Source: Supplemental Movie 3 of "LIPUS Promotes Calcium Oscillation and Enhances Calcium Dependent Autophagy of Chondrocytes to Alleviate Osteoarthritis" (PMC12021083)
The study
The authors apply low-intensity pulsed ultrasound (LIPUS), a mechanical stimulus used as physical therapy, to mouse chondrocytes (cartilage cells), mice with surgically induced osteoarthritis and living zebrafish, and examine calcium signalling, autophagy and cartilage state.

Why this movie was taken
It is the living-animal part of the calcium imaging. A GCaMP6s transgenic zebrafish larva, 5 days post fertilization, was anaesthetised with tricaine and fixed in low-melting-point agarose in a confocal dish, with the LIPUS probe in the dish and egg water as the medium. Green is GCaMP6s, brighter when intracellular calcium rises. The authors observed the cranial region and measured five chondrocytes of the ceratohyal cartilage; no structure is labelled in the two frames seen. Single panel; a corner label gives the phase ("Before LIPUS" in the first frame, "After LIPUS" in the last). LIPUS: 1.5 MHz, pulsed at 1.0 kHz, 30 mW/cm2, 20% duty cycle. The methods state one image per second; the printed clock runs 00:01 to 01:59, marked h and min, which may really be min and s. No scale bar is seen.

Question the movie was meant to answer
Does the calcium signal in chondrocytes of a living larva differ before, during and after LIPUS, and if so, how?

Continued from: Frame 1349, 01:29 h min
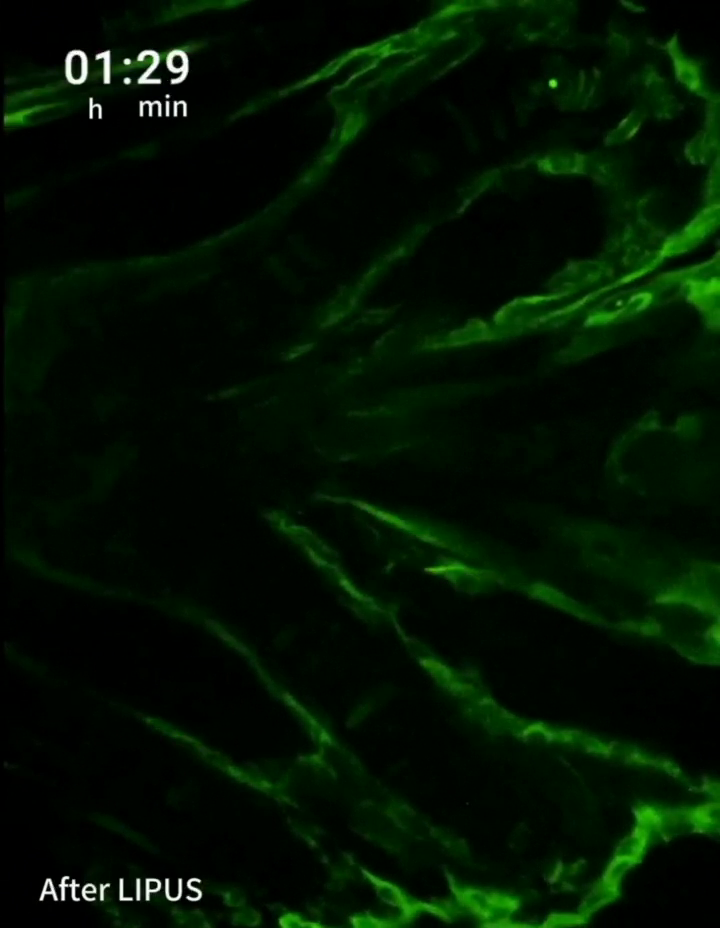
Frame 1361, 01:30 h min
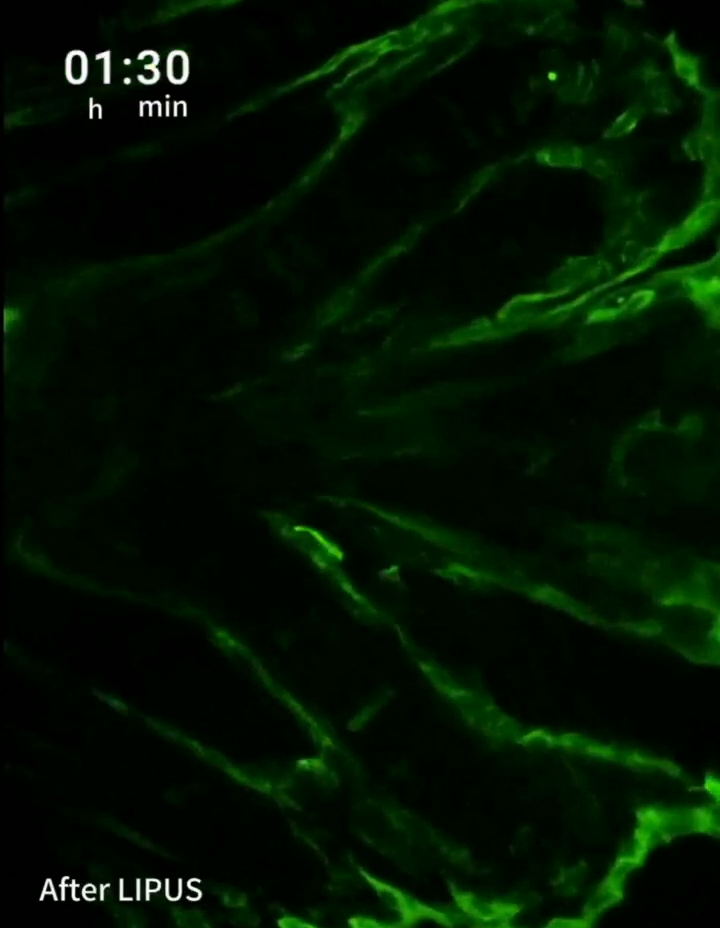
The pulse in the pointed sheath-like cell ends during this interval, and other single cells take their turns. That cell stays bright for most of the step, then dims in place, which fits calcium being cleared. Only then does a curved stretch at the front of the adjacent band's border light, with no visible wave linking the two. A flat cell on an outer strand also fires and fades.

The muscle episode peaks and eases: the outer strands flash brightly at the start of 01:30 as the tissue is pulled furthest, then dim while it settles back.

The presumed cartilage responds as the load comes off. The slender chondrocyte-like cell brightens modestly and unevenly, and an oval cell flashes briefly among the opposite band's crossbars. Both follow the strand flash within the same clock unit, so loading or movement through focus is as plausible as spontaneous firing, and a delayed LIPUS effect cannot be told apart.

All this happens within about one clock unit, which is comfortable for calcium entry and clearance if the unit is a minute. The small body between the bands also reappears in place, so a fixed cell or process seems likelier than drifting debris.

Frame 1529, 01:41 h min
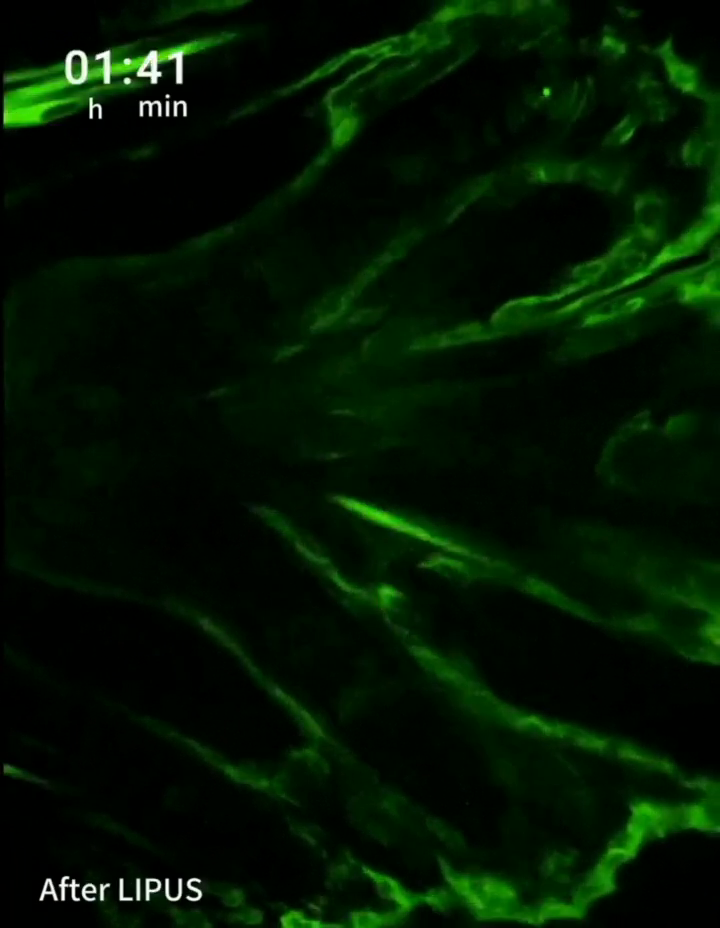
Muscle breaks the longest quiet spell about a minute of clock time (60 units) after LIPUS. First, two cells fill strongly: a block-shaped cell where an outer strand joins a band at 01:30–01:31, and the swollen bend of the adjacent inner-band border at 01:31. From 01:32 until 01:40 calcium stays mostly low: the curved border cell is dim, the slender chondrocyte-like cell settles to a faint outline, and one compact cell on a ring-shaped structure near the midline flashes around 01:33–01:34.

By 01:41 parallel strands at one outer front edge light strongly, with a weaker strip on the opposite edge and a long, tapered element beside an inner band. Together the band borders shift slightly forward and toward the midline. Parallel, fibre-like shape, near-synchronous calcium and displacement fit contracting muscle, driven by calcium released from the sarcoplasmic reticulum. This resembles the earlier jolts but is brighter. Standard tricaine silences nerve rather than muscle itself (PMC4121177), so fibres could fire on their own. Movement into focus could add brightness.

The slender cell's outline disappears in that same step, more likely carried out of focus than suddenly emptied of calcium. Such twitches also load cartilage, so they complicate any comparison before and after LIPUS.

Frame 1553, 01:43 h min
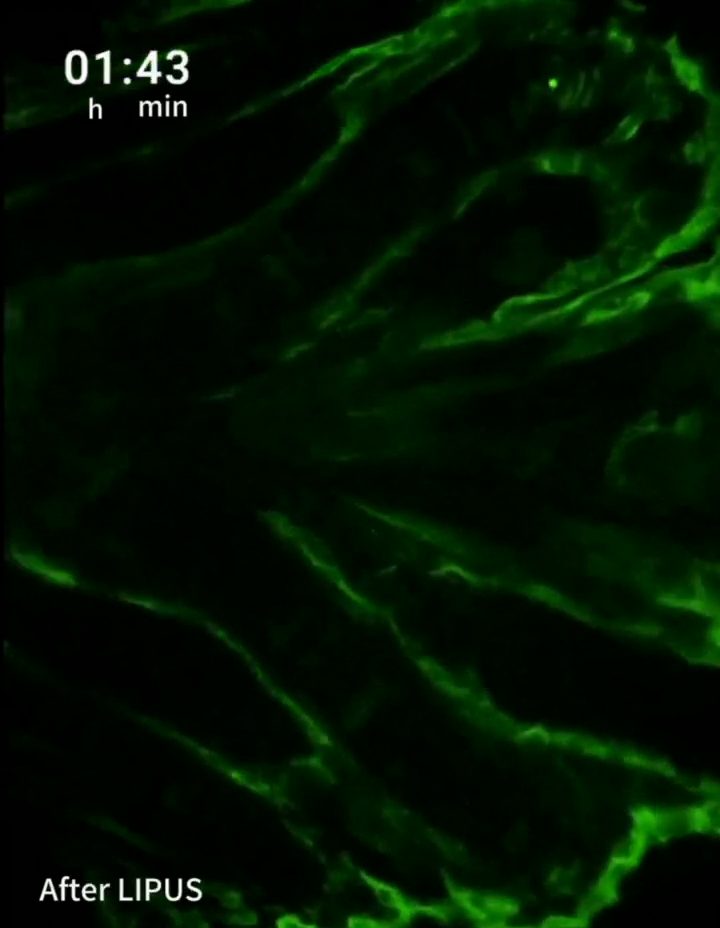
The presumed muscle fibres end their main calcium burst quickly. The parallel strands at the outer front edge and the tapered element beside an inner band fall well below their peak by early 01:42, although the strands flicker weakly until 01:43. The inner-band borders also settle rearward, which supports the twitch: calcium is probably pumped back into the sarcoplasmic reticulum as the fibres relax, with smaller contractions following.

Sheath-like cells then fire in a staggered series. Short stretches of one band's border light first. A flat cell on an outer strand follows, then the angular cell where strand meets band, along with two cells on the opposite side, and all are dim by late 01:43. A small cell on an outer strand instead stays bright across most of the interval before dropping, so calcium entry or release there probably outlasts a single pulse. No wave links these cells. The twitch may have stretched some of them, but similar firing occurred without visible muscle activity.

The presumed cartilage interiors stay mostly dim, so this twitch is not followed by a strong chondrocyte pulse here.

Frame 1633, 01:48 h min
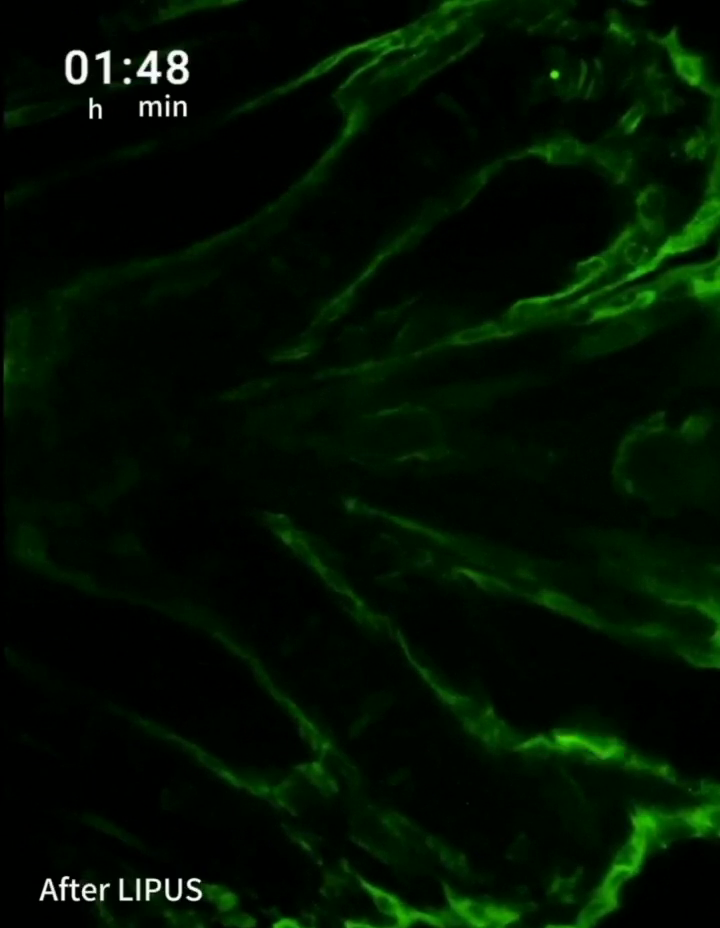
A single cell inside the presumed cartilage pulses more than 60 clock units after LIPUS, and alone. At 01:44 a capsule-shaped cell lights crosswise in one band, as a coin-like chondrocyte would look edge-on, and by 01:45 only faint crossbars remain there. Neighbours in the stack stay dim, so the calcium is probably raised and cleared within that cell. The pulse comes when the muscle burst has subsided, so focus shift is unlikely, but delayed LIPUS, an after-effect of loading and spontaneous firing remain open.

On the rear part of the opposite inner-band border, one sheath-like stretch fires at 01:45 and dims by 01:46, then the stretch abutting it behind fires at 01:48. Local signalling is possible, but the quiet gap argues against a simple continuous wave. A small angular cell between the bands fires at 01:44 and 01:47 in one place, supporting a resident cell with recurring pulses.

In between, at 01:46, the presumed muscle twitches again: the outer strands flash, the tissue jolts forward and a cell at the upper band's bend fills. It lasts only a moment, and outlines are sharp again by 01:48.

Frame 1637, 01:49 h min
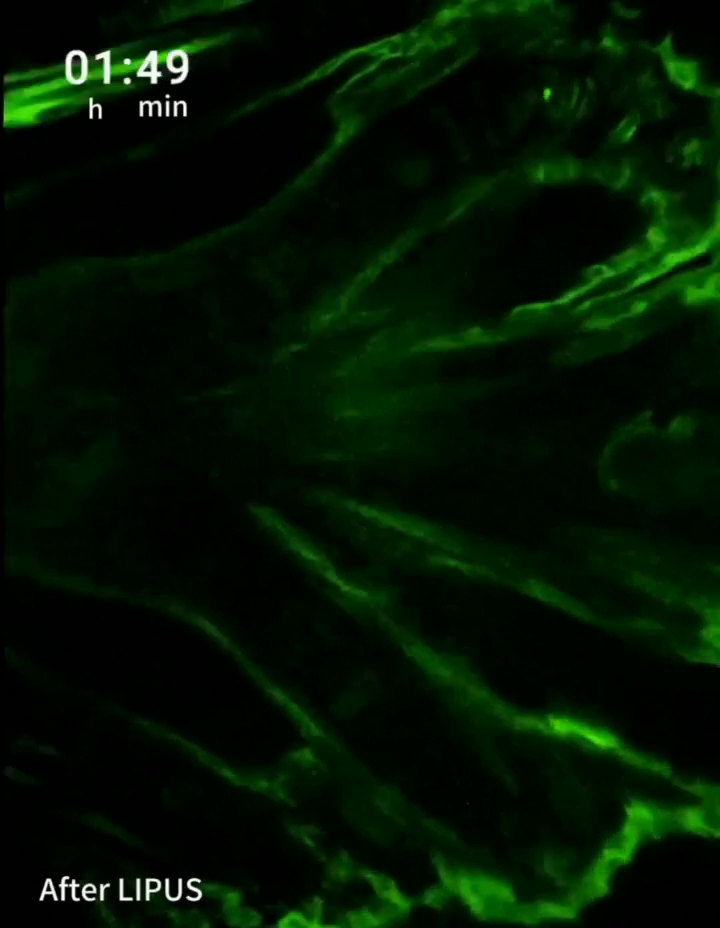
The presumed jaw or hyoid muscle probably twitches again, only about three clock units after the brief twitch at 01:46. The same parallel strands at one outer front edge go from dim to strongly bright in this step, while only faint streaks appear at the opposite edge. A diffuse, streaky glow also rises between the front ends of the inner bands, perhaps from active fibres just out of focus.

The tissue moves with this signal: band tips and the midline ring shift forward, and both sides draw toward the midline. Repetition of strand calcium with displacement strengthens the muscle reading, though which came first remains unresolved. The tiny persistent spot travels with its neighbouring crossbars, so it is probably fixed in the tissue.

The rear-border cell active at 01:48 stays bright, so its rise preceded this visible twitch. Fine outlines blur as the tissue moves, so small brightness changes along the borders say little about calcium. The presumed cartilage shows no clear new pulse, even under this probable muscle load.

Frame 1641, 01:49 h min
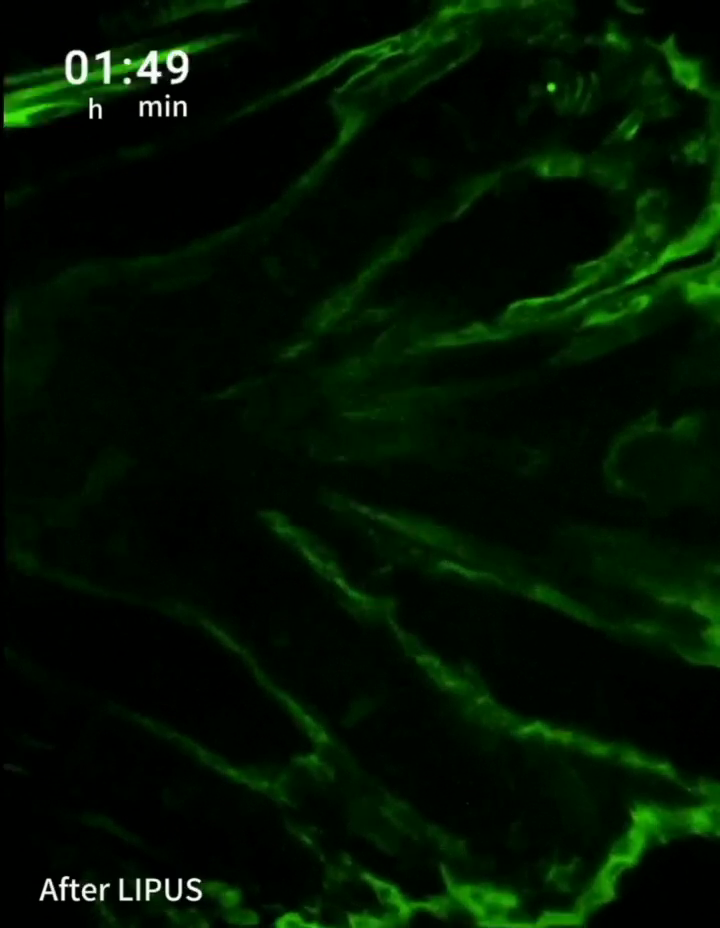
The probable twitch is already letting go: the band tips, the midline ring and the persistent spot settle rearward, and the two sides ease apart, reversing the last shift. The parallel strands at the outer front edge stay bright as the tissue returns, whereas the streaky glow between the inner bands fades. Either the strands relax before GCaMP6s releases its calcium, or fibres in that midline glow did more of the pulling; fading by defocus is also possible.

The rear-border sheath-like cell, bright since 01:48, drops to near its neighbours' level in the same step. Its border sharpens as it dims, so blur alone does not explain the loss and calcium clearance is likely, although the plane change probably makes the drop look steeper.

Thin curved crossbars beside the persistent spot look crisper without brightening much, consistent with refocused chondrocyte outlines. The presumed cartilage shows no clear pulse as the load comes off.

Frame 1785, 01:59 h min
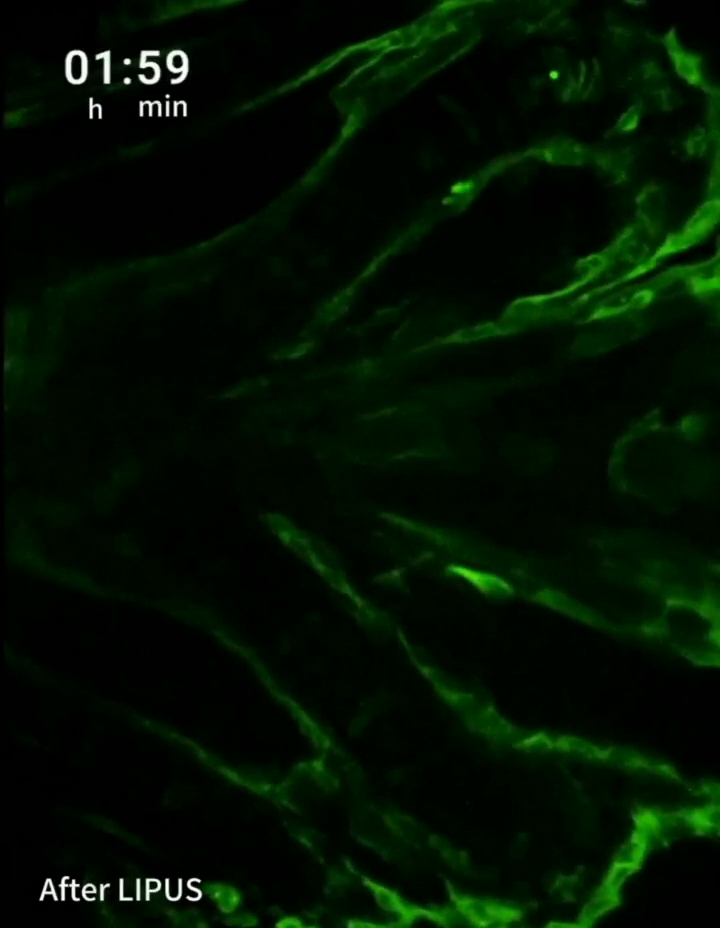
The muscle burst ends by 01:50, and the lower head drifts back to sparse, single-cell calcium activity almost 80 clock units after LIPUS. While the tissue settles at 01:49–01:50, several cells fire: stretches of one front border, a wavy cell on an inner-band border and the rear-border cell again, in its old place. The slender chondrocyte-like crossbar brightens at 01:50 with two small bodies nearby in the same band, just as the burst eases. Loading or movement through focus could explain this; nothing ties it to LIPUS.

From 01:52 the field is quiet. A compact body at the rear end of an inner-band border is bright at 01:52 and gone by 01:54, and two patches on the opposite inner-band border light together at 01:55.

A tapered sheath-like cell brightens from 01:57 and is strong by 01:59 without moving, so its calcium is probably rising. At 01:58 a brief twitch intervenes: the outer strands flash and the tissue jolts. The tapered cell was already brightening, so it needed no trigger, but a small cell on the opposite side lights with the twitch and remains lit at 01:59.

No sustained chondrocyte rise is visible; smaller changes would need cell-by-cell measurement.

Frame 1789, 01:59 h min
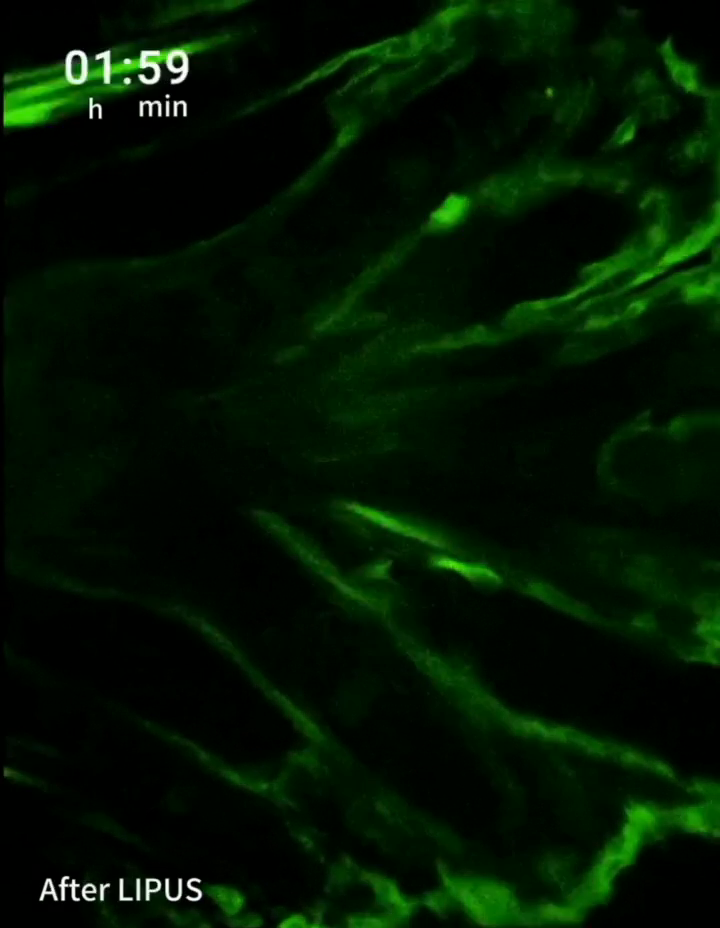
The presumed jaw or hyoid muscle twitches again, only about one clock unit after the brief one at 01:58. The same outer front strands fill strongly with calcium, with a much weaker strip on the opposite edge, and the long tapered element beside the inner band lights as it did at 01:41. The band tips, midline ring and persistent spot again shift forward or toward the midline. Twitches at 01:41, 01:46, 01:49, 01:58 and now are unevenly spaced, so they suggest irregular residual motor drive or spontaneous fibre firing rather than a fixed rhythm. Standard tricaine quiets nerves but does not block contraction of the muscle itself (PMC4121177).

The small sheath-like cell that had begun to light becomes a solid, brighter body, while on the other side the tapered sheath-like cell dims slightly. Stretch or local signalling could raise calcium in the first, but the blur and shift mean focus may contribute.

The presumed cartilage interiors show no clear pulse, and the crossbars beside the spot blur away with the movement. Recurring muscle load therefore remains a confounder for comparisons before and after LIPUS.

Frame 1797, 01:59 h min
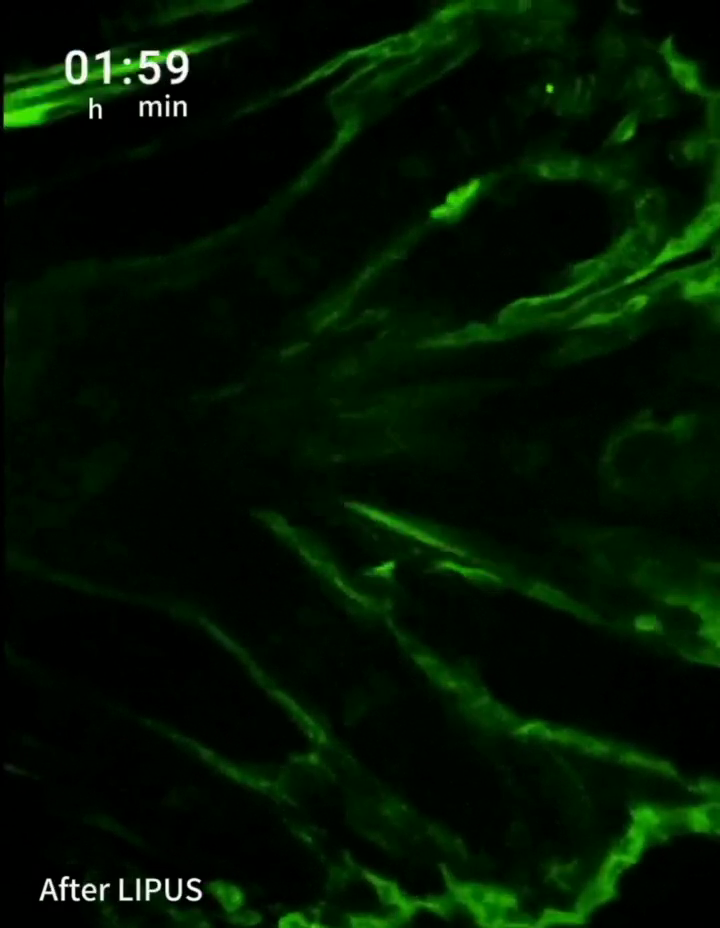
The presumed muscle relaxes and then fires once more. Its outer front strands lose most of their calcium signal as the tissue eases rearward and the persistent spot moves away from the midline. They then refill in step with a partial return of both, as fibres would when the sarcoplasmic reticulum takes up calcium and releases it again. Both the release and the refilling fall within one clock unit, so contractions can follow each other closely, in bursts rather than at a steady interval.

The tapered element ahead of the tapered sheath-like cell dims and brightens with the strands, so it probably belongs to the muscle, although focus could contribute. The sheath-like cell itself dims only partly and stays above its resting level, so its calcium is clearing slowly. The small angular cell between the bands peaks during the relaxed phase, so its recurring pulse does not simply follow contraction.

An oval cell at the edge of one presumed cartilage band also flashes once, during the relaxed phase, just after the first twitch, while its neighbours stay dim. It may be a sheath cell or a chondrocyte; load release could trigger it, but one isolated pulse does not establish a LIPUS effect.

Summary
Cartilage, sheath and muscle cells keep cytosolic calcium low with pumps; GCaMP6s brightens when channels or stores release it. In this larva single cells, mostly sheath- or connective-tissue-like, pulsed throughout, but not at a constant rate. Detectable pulses per ten clock units rose from about 13 to 29 before LIPUS, to 47 and then 84 during it (00:19–00:40), stayed near 55–60 until 01:00, and fell to about 16 after 01:20. More places took part; pulses did not become longer, and no tissue-wide or sustained rise appeared.

Chondrocyte-like cells in the presumed cartilage pulsed singly: one strongly before LIPUS (00:14–00:18), another during it (00:24, 00:36), and several afterwards (including 00:47–00:55, 01:14, 01:18, 01:44 and 01:50).

Presumed muscle fired repeatedly. Mirror-image strips beside the midline lit from 00:38 to 01:14, and outer strands flashed with tissue jolts, weakly from 00:19 and most strongly from 01:41. A compact cell crawled along the midline, like a leukocyte.

The clock is probably hours and minutes as printed: cells change many times within a unit. LIPUS then lasted about 20 minutes. Cell identities are inferred.

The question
Yes, with limits. Calcium signalling differs between phases in how often cells pulse: in equal 20-unit windows outside the midline, about 32 pulses before, 114 during and 87 just after LIPUS. The increase is gradual, peaks late in the stimulus and fades over some 40 units. It began before LIPUS, while the head was drifting, so a trend from mounting or focus cannot be excluded; there is no sham larva. For chondrocyte-like cells the evidence is weaker: two clear pulses before, two or three during and about 16 in the four-times-longer period after. Compare 00:01, 00:37 and 01:35 for quiet, dense and quiet tissue.

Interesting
1. Chondrocyte-like pulses cluster with muscle. Eleven of 21 began with a visible muscle event or within about half a clock unit after it, where three or four were expected by chance. Contraction may load cartilage and open channels such as Piezo1 and TRPV4, which respond to deformation in isolated chondrocytes (PMC5279942); movement through focus is the rival explanation. My confidence is moderate. A second, calcium-insensitive colour and a muscle blocker, with and without Piezo1 or TRPV4, would test it.

2. Muscle twitches despite tricaine. At standard doses tricaine silences nerves but does not block directly evoked muscle contraction (PMC4121177), so fibres may fire spontaneously, or motor drive may persist. A jolt precedes the LIPUS label, so ultrasound is not required. I am fairly confident about muscle, unsure about cause. Sham ultrasound and a neuromuscular blocker would help.

3. The pulse rate stays raised after the stimulus stops. Sheath cells might be sensitised, release ATP to neighbours, or simply follow a slow drift. Abutting stretches sometimes fire in succession (00:20 then 00:28; 01:45 then 01:48), but no wave links them. My confidence in a LIPUS cause is low. Repeated on–off cycles in one larva, with purinergic or gap-junction block, would separate these.

